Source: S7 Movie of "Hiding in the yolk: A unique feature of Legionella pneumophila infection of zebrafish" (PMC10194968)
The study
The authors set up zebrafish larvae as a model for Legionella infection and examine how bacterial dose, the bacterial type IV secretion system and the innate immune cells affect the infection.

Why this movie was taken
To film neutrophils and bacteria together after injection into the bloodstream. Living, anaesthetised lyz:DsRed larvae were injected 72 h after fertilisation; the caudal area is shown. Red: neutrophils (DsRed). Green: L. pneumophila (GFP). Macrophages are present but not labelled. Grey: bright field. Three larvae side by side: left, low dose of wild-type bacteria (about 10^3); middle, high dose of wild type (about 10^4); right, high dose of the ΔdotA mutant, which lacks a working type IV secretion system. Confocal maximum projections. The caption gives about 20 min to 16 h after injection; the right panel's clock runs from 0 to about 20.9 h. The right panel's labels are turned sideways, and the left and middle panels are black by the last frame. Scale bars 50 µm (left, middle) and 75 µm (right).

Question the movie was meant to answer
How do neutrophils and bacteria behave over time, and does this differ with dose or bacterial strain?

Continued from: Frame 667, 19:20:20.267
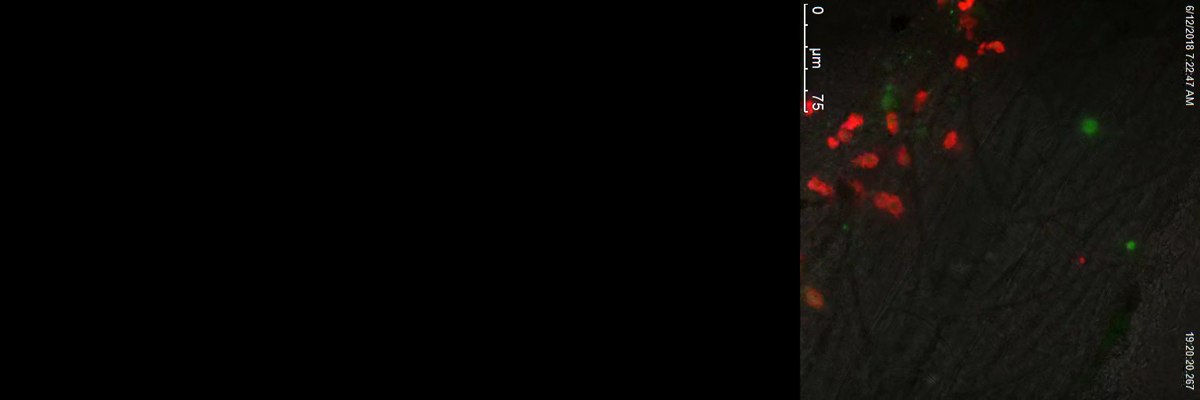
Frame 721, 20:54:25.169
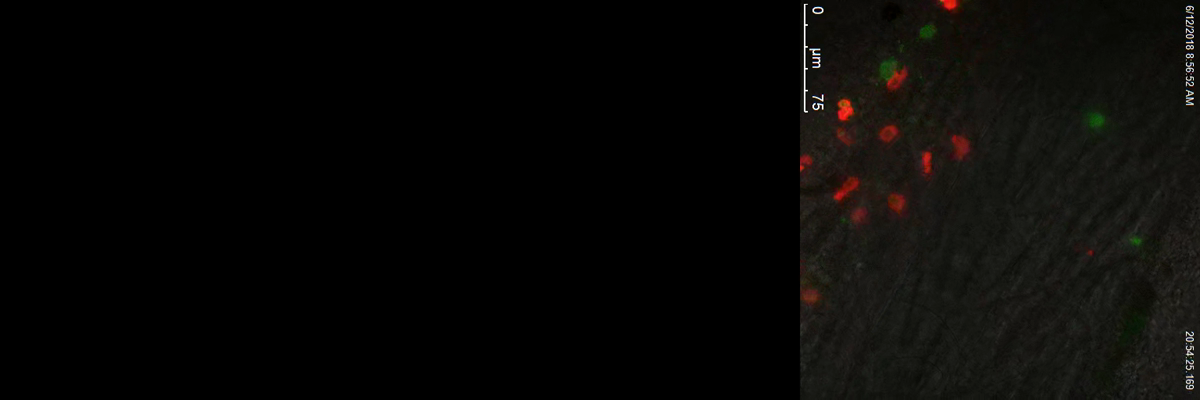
Neutrophils in the ΔdotA larva are now mostly free of bright cargo, and the remaining GFP sits largely in a few bodies without DsRed. By about 19 h 38 min the faint haze has become a rounded, cell-sized body cupped by neutrophils, and a second such body appears nearby. Both persist, so each is probably a macrophage with diffuse GFP. Contact at the first body lasts over an hour. The DsRed there stretches out at 20 h 40 min; by 20 h 54 min one neutrophil stays attached while a brighter one with small GFP cores lies apart. Probably two cells separated, but the GFP body remains, so any cargo transfer is unproven.

Beyond the mass, both GFP-only bodies and the DsRed fragment persist without new neutrophil visits. Across nearly 21 h, ΔdotA shows extensive apparent neutrophil uptake and loss of GFP, without visible expansion. Residual signal means sterility is unproven, and GFP alone cannot show viability.

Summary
In the caudal haematopoietic tissue, resident phagocytes meet bacteria arriving in the blood. Panel clocks differ, so times below belong to each larva.

At low dose, neutrophils stayed numerous and motile. They packed into a dense, nearly GFP-free cluster in the first 2 h 30 min, which then loosened and shed fragments. Bacteria became sparse by about 4 h and nearly vanished by about 9 h, consistent with containment.

At high dose, wild-type bacteria were engulfed early by some neutrophils, but DsRed area fell to about a third by 1 h 48 min and a sixth by 4 h 48 min. Loaded, rounded cells repeatedly lost DsRed in minutes and left their bacteria in place, which points to death. Later arrivals crawled, visited foci and mostly left. Bacterial foci outlasted the neutrophils; many faded after about 8 h 30 min, but the isolated clump stayed bright to 16 h, without clear expansion.

In the ΔdotA larva, neutrophils occupied nearly the whole main mass by about 1 h 50 min. By 3 h 39 min they were round cells with DsRed rims and GFP cores, suggesting engulfment. From about 5 h they loosened and regained protrusions while cores shrank and dimmed, probably through digestion or acid quenching. By 20 h 54 min most neutrophils had no bright cargo, and the remaining GFP lay mainly in DsRed-free bodies, some probably macrophages.

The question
The movie answers largely, for these three larvae. At low dose, neutrophils remain abundant while GFP nearly disappears (4 h 12 min and 11 h 20 min on that panel's clock). At high dose, wild-type bacteria outlast neutrophils that are lost after loading (48 min, 2 h 48 min, 4 h 12 min). Stationary neutrophils that vanished between frames and left GFP behind numbered about ten here, against one at low dose and three with ΔdotA; some may be departures. High-dose ΔdotA is heavily occupied by neutrophils that survive, then largely lost from view (3 h 39 min, 9 h 52 min, 20 h 54 min). Dose and secretion are plausible causes, but each condition is one larva, and ΔdotA began in larger masses. No death marker or bacterial viability is shown. Companion recordings with labelled macrophages show the same order: GFP almost gone with low dose and ΔdotA, about half its area left at 14 h with high-dose wild type. In zebrafish given lethal *Shigella* doses, neutrophils also become depleted, but not in larvae that control infection (PMC3764221).

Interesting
1. Loaded neutrophils at high dose disappeared in place within about 1.5 to 3 min, leaving cell-sized groups of bacteria. Lysis is likely; its trigger, and whether it needs secretion, is not shown. Isolated human neutrophils instead kill wild type quickly and leave secretion mutants intact (PMC8262857), so bacterial load per cell or the living tissue may matter. Film a membrane-integrity dye and a caspase reporter, with size-matched wild-type and ΔdotA clumps.

2. A ΔdotA-associated neutrophil travelled with a GFP body from about 10 h 13 min, then stretched and separated by 12 h 54 min, leaving it behind. It may have released cargo, or accompanied a laden macrophage. Neutrophils can pass fungal spores to macrophages through a tether (PMC6746390); transfer here is speculative. Two-colour phagocyte reporters with a membrane label, imaged at short intervals in three dimensions, would distinguish these.

3. Low-dose neutrophils clustered twice with little GFP among them: for about two hours from the start, and briefly at 11 h 20 min, dispersing by 11 h 28 min. Residual bacteria, dying cells or neutrophil signalling such as leukotriene B4 could cause this. The clustering is clear, swarming only a guess. Image mock-injected larvae, and block leukotriene B4 signalling.

